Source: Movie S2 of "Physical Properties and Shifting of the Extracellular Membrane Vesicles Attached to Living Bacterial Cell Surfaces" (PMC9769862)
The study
The authors use fluorescence microscopy and high-speed atomic force microscopy (AFM) to study how MVs released by Paracoccus denitrificans interact with the surface of living recipient cells of the same species. MVs can carry a hydrophobic quorum-sensing signal.

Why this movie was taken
It is an enlarged clip (40:30–42:00 min:sec) trimmed from a long recording of one cell made after purified MVs (1.1 × 10^9 particles/mL) were added to the imaging chamber. The cell is an AHL reporter strain (lacks pdnI, carries a GFP reporter plasmid), immobilised on poly-L-lysine-coated mica in PBS. This is a single topographic AFM panel, with no fluorescence; the colour scale represents surface height (brighter is presumably higher, but no colour key is given). The curved cell surface is the background. A white arrow added by the authors marks one MV particle. The parent movie was recorded at 2 s per frame; the printed clock runs from 0 to 90 s. Scale bar 100 nm.

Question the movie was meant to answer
How does an individual MV behave on the living cell surface over this period?

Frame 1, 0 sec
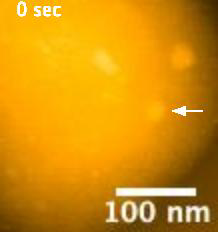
The outer surface of a living Paracoccus denitrificans cell fills this view, forming a dome that falls away toward the cell's edge. In Gram-negative bacteria this surface is the outer membrane, with lipopolysaccharide and proteins facing outward, and MVs are small membrane-bound sacs shed from such envelopes. In P. denitrificans they can carry a hydrophobic, long-chain AHL that travels poorly through water, so a vesicle reaching a neighbour could deliver signal to it. This recipient lacks pdnI and so depends on AHL from outside, but the AFM reports only topography, not signal transfer or GFP. The experiment asks whether a single MV stays put, slides, detaches or merges with the envelope.

About 40 minutes into the parent recording, the arrowed MV sits on the sloping shoulder of the cell as a low, rounded rise roughly 20 nm across. It must be held at least loosely, because a freely diffusing vesicle would not survive line-by-line scanning as a compact bump. Its faint relief may mean that it is small, flattened or partly sunk into the surface. A rounder particle nearer the edge and an elongated one higher on the dome are probably also MVs, though native surface protrusions could look similar. One frame cannot separate adhesion from fusion.

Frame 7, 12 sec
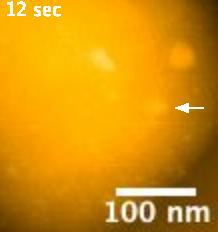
The arrowed MV stays held on the shoulder of the recipient's outer membrane for these 12 s, but it makes one small slip. Measured against its two neighbours, it keeps within about 3 nm of one spot through 8 s. Between 8 and 10 s it shifts roughly 6 nm along the shoulder, on the side facing the rounder particle, and is still there at 12 s. The neighbours move less than 2 nm in that step, so drift of the cell or scanner does not explain it. The MV probably pivoted or swapped a contact or two, although part of the shift could be its change of outline. A free vesicle this size would diffuse micrometres within a second, so something must be restraining it, perhaps contacts with lipopolysaccharide or outer-membrane proteins, though topography cannot identify the tether.

The MV's relief does become less distinct: it is still a compact bump through about 8 s, then looks broader and fainter at 10 and 12 s, while the rounder neighbour remains clear. It may be flattening against the envelope, sinking into the surface or wobbling on its attachment under the tip. Two weak frames do not establish fusion, and tip tracking on the slope could also soften it.

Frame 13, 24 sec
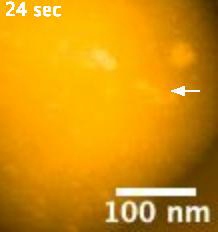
The MV loosens its hold and then starts to move across the recipient's surface without visibly leaving it. From 14 to 22 s it stays near the same site but alternates between states: its outline breaks into scan-line streaks at 14, 18 and 22 s, and returns as a more coherent bump at 16 and 20 s. Streaking means the vesicle is moving between successive passes of the tip, as expected if it rocks on a few weak contacts. Its return as a bump also makes wobbling a better explanation than sinking or fusion for the earlier fading.

At 24 s the MV no longer forms one bump. Its relief is a faint diagonal smear about 30 nm long, running from close to the old site to a clearer end roughly 35 nm away, farther in toward the crown of the cell. Successive scan lines therefore recorded it at different places, as expected for a vesicle caught in transit. The two neighbours shift only about 1-4 nm, so drift cannot explain the smear. The MV probably broke some contacts and formed others nearby, either by thermal motion or nudged by the tip. Its exact position is uncertain, and this frame alone does not show whether it will settle inward or return.

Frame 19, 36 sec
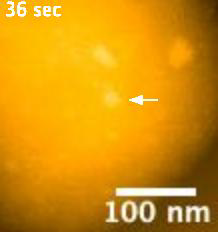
The MV is now travelling across the recipient's outer membrane while staying attached. It moves inward from the shoulder toward the crown of the cell and by 36 s lies roughly 60 nm from the site it held at 22 s. It moves in hops: it is about 40 nm from that site by 26 s, hardly shifts to 28 s, then takes steps of roughly 8, 15 and 16 nm by 30, 32 and 34 s, and ends with a step of about 8 nm partly back. It is streaky at 32 and 34 s and a compact bump about 20 nm wide again at 36 s. The two neighbouring particles move only a few nanometres, so the vesicle itself moved.

The MV probably makes several weak contacts, perhaps with lipopolysaccharide or proteins, that break and re-form one after another. That would allow sliding or rolling far slower than free diffusion, without release. The bent path and the short step back suggest wandering rather than directed transport, though tip pushing remains possible. Reappearing intact after moving argues against fusion so far. A low rise stands ahead of the MV at 26 and 28 s. It was already faintly present at the same place while the MV was on the shoulder, more than 60 nm away, so it is a separate surface feature or a small bound particle. The MV comes to rest within about 15 nm of it.

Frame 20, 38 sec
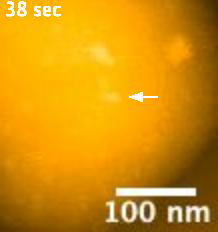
The MV pauses at its new site nearer the crown of the cell, still attached to the outer membrane. Its apparent shift is only about 3 nm, and both neighbouring particles and the cell's edge shift slightly in the same general direction, so this is probably drift of the cell or scanner rather than another hop.

The MV's relief does change, from a compact bump to a fainter streak, flattened across the scan lines. It was probably caught by only a few tip passes, as if rocking on weak contacts or being pushed aside briefly, much like its behaviour before the earlier hops. Brief flattening against the envelope would look similar, and one weak frame cannot show fusion. The low rise that was there before the MV arrived still shows between the MV and the elongated particle, about 15 nm from the MV's centre. It is therefore not the same vesicle caught twice, but it could be either part of the recipient's own surface or a smaller bound particle.

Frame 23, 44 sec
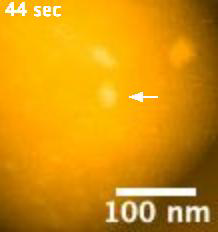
The MV settles into a steadier hold near the crown of the cell, still attached to the recipient's outer membrane. It regains a broad bump at 40 s, turns ragged and streaked again at 42 s, and by 44 s is a smooth oval about 20 by 30 nm, its clearest relief since it began moving. This recovery argues that the faint streak at 38 s was rocking on weak contacts, not collapse into the envelope.

The MV also shifts roughly 8 nm relative to its two neighbours, mostly between 42 and 44 s. That is less than its own width, so it probably swapped a few contacts or pivoted on them without making a full hop. The shift brings its centre to about 10 nm from the low rise, which no longer stands apart by 44 s. The MV probably now lies against or over that rise, which may add to the length of the oval. Whether leaning on it steadies the vesicle is a guess. The MV remains separate from the elongated particle, with no sign of merging.

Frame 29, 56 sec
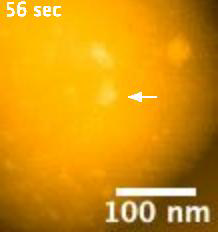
The MV stays held near the crown of the cell, rocking on its contacts with the outer membrane but making no lasting hop. Over 12 s its net shift is only a few nanometres, comparable to the drift of its two neighbours. It is compact at 46 and 50 s, ragged at 48 s and thinly streaked at 52 s, then recovers as a bump by 54 s. The elongated particle on the same part of the dome stays better defined, so general loss of tip tracking is a poor explanation. This site, beside the low rise, probably offers more or better-placed contacts than the stretch the MV crossed in hops, although similar wobbling preceded its earlier move.

By 56 s the MV is broader and fainter, with a weak extension toward the elongated particle. The low rise lies on that side, about 10 nm from the MV's centre, so the extension is probably the rise showing beside the vesicle. The MV may also be leaning or flattening slightly. It and the elongated particle remain distinguishable, and its repeated recovery still argues against fusion with the envelope.

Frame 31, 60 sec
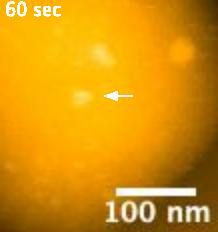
The MV breaks its roughly 20 s hold and hops farther over the crown, away from the cell's edge, without leaving the outer membrane. Nearly all of the move happens between 56 and 58 s, when it shifts about 28 nm, more than its own width. By 60 s it has moved roughly 9 nm more relative to its neighbours. Over these 4 s the elongated particle shifts only about 1 nm and the edge particle about 5 nm. The rocking seen earlier was therefore probably partial loosening, with enough contacts finally letting go at once to allow a jump before new ones formed.

At 60 s the MV is again a compact bump about 20 nm wide, which weakens the flattening reading at 56 s and argues against fusion. It moved away from the elongated particle, so the faint extension at 56 s did not foreshadow contact. The hop runs largely along the scan lines, so a push from the tip remains possible alongside thermal motion.

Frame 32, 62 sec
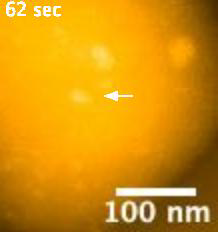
The MV holds at its new site on the crown after the long hop, so its contacts with the outer membrane have probably re-formed. Its centre shifts only about 3 nm in 2 s, slightly more than the roughly 1 nm shift of its neighbours but a small fraction of its own width. Its relief is slightly softer and now slants, consistent with pivoting or rocking on those contacts, although a change in how the tip crossed it could look the same. It remains a distinct bump, with no sign of fusion or release.

The low rise is clear again between the MV and the elongated particle, roughly 35 nm from the MV and about 10 nm from the place it left at 56-58 s. It sits where it did before the MV arrived, so the vesicle had been partly hiding it and has now uncovered it. A surface feature of the recipient or a small, firmly bound particle would behave this way. Whether it helped hold the MV there is a guess.

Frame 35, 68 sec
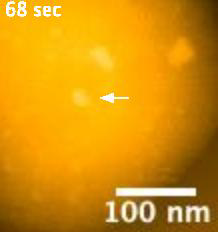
The MV keeps its hold at the new crown site, and its contacts with the outer membrane now look able to restrain it between hops. Over these 6 s it ends only about 2 nm from where it began, no more than the small shifts of its neighbours. It still rocks: its relief breaks up at 66 s and moves roughly 3 nm, then returns at 68 s as a compact bump about 20 nm wide. That recovery fits a few contacts loosening while others hold, and again gives no sign of fusion or release. Passing deflection by the tip could look the same.

The low rise near the MV's former site fades after 62 s and is only just above its surroundings by 68 s, although the MV has not moved back over it. It was similarly faint in some passes before the MV came, so this is probably relief near the limit of what the tip resolves rather than a feature leaving the surface.

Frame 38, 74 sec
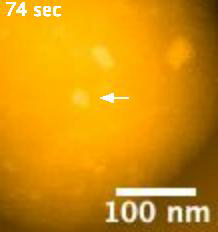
The MV stays held at its crown site, now for about 14 s since it settled there at 60 s, and it rocks less than before. Its centre stays within about 2 nm over these 6 s, no more than its neighbours shift. It remains a compact bump about 20 nm wide in every pass, tilting only slightly at 72 s, without the streaking or break-up seen at 66 s. Probably more of its contacts with the outer membrane are engaged at once, though the calm period is short and the roughly 20 s hold before the long hop also ended abruptly.

Because the tip keeps scanning it without dislodging it, tip force alone does not readily explain the earlier hops; a push could still matter when the contacts are already loose. The MV's relief is marginally softer at 74 s but does not decline steadily, so there is still no evidence that it is fusing with the envelope.

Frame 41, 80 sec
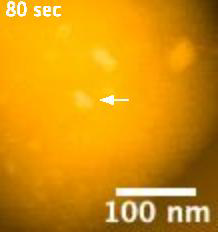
The MV keeps its hold on the crown, now for about 20 s since it settled there at 60 s, but it has begun rocking on its contacts again. Its apparent shift of about 4 nm is shared by both neighbouring particles, mostly between 78 and 80 s, so this is drift of the cell or scanner rather than a hop. Its outline does change: it leans at 76 s, becomes a ragged wedge at 78 s, and returns at 80 s as a softer, slanted oval. Some contacts with the outer membrane probably loosened while others held, so the calm I noted at 74 s was brief rather than a lasting tightening.

The slant could come from pivoting, from slight deformation of the soft vesicle, or partly from the tip, since the edge particle also changes outline at 78 s. The MV still stands above the envelope, with no sign of release or of progressive flattening toward fusion. A faint bump farther over the crown is clearer at 80 s, but whether it is another MV or a surface feature is unknown.

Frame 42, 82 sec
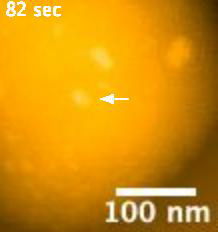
The MV keeps its hold on the crown, now about 22 s after settling there. It shifts only about 3–4 nm, in the same direction and by about as much as the elongated particle and the edge particle, so the recipient cell or the scanner drifted and the vesicle did not hop. Its relief is slightly more compact than the softer, slanted oval at 80 s, which fits rocking on contacts with the outer membrane that loosen without all letting go. It shows no release or progressive flattening toward fusion.

The low rise between the MV and the elongated particle is distinct, about 33 nm from the MV, close to the 35 nm I estimated at 62 s. It has now been found at nearly the same place before the MV arrived and after it left, which fits a fixed low feature of the recipient's surface that the tip resolves unevenly. A small, firmly bound second particle remains possible.

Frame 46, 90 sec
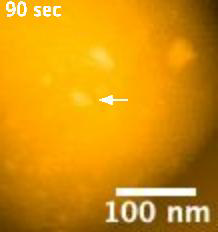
The MV ends the clip still attached to the outer membrane near the crown, about 30 s after settling there at 60 s. Its shifts of up to about 4 nm are largely shared by the elongated particle, so drift explains most of them. Its relief is compact at 82–86 s, then broader and slanted at 88–90 s, probably from rocking or slight deformation on its contacts. It remains distinct, with no visible release or completed fusion; whether its AHL reaches the cell cannot be judged here.

The low rise beside it persists faintly near the same place, favouring a surface feature. The bump farther over the crown, by contrast, is streaky at 88 s and lies nearly 40 nm away at 90 s, about 50 nm from the MV. If it is the same object, it is probably another mobile MV or surface component, though its path is unclear at 84–86 s. Across the 90 s, the arrowed MV alternates holds with hops, which fits reversible multipoint adhesion, with tip influence not excluded.

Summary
The recipient's outer membrane holds the arrowed MV without immobilising it. The vesicle probably binds through several weak contacts, perhaps with lipopolysaccharide or proteins. When a few loosen it rocks, and when enough let go it hops and re-binds nearby. From 0 to 22 s it stays on the cell's shoulder, slipping only about 6 nm at 8–10 s, with its relief later alternating between a bump and streaks. At 24 s it is caught in transit as a smear, and by 36 s it has moved inward in steps to a site nearer the crown, about 60 nm from where it was at 22 s. It holds there for about 20 s beside a low rise, hops about 28 nm between 56 and 58 s, and from 60 to 90 s rocks in place. Its net displacement is roughly 90 nm relative to the elongated neighbour, which, like the edge particle, moves little beyond shared drift. Free diffusion would carry a vesicle this size micrometres within a second, so it is strongly restrained. It remains a separate bump at 90 s, with no visible release or completed fusion.

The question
The movie answers this clearly for this one vesicle's motion and partly for its fate. The MV stays on the living cell surface and moves along it, alternating holds with hops. The frames at 0, 36 and 60 s show it at three sites while its neighbours keep theirs, and those at 60, 74 and 90 s show the last hold. The parent recording (Movie S1) sets the scale: a particle sits at the shoulder site for at least 12 min before this clip, and one stays near the final site, within about 10 nm, for at least 12 min after it. The clip therefore catches a brief relocation between long holds, and the later persistence argues against prompt fusion or release. This assumes it is the same particle, which I followed only every 8 s there. The movie cannot identify the contacts, separate thermal motion from tip pushing, or show AHL delivery. One MV cannot show what is typical.

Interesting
First, the neighbouring particles stay put while the arrowed MV moves. In Movie S1 the elongated one first appears about 33 min on the clock, so it is probably a bound vesicle, though a protrusion formed later is possible. I am confident of the difference in motion, not its cause. Tracking many MVs with labelled membranes alongside AFM could separate tighter binding from partial merging.

Second, rocking often precedes hops but also occurs without them, as if contacts must fail together. Minutes of scanning with little movement on either side make steady pushing by the tip an unlikely sole cause, but I am unsure the motion is thermal. Varying tip force, scan direction and frame rate would test tip influence; altering lipopolysaccharide or ionic strength would test the contacts.

Third, a low rise stands at one place from the start, while the MV is still more than 60 nm away. The MV then rests beside or over it for 20 s and uncovers it on leaving. I am fairly confident that the rise is separate from the MV, but not whether it is an envelope feature or a small particle, or whether it held the vesicle. Mapping the surface before MV addition and testing whether dwell sites coincide with such rises would tell.

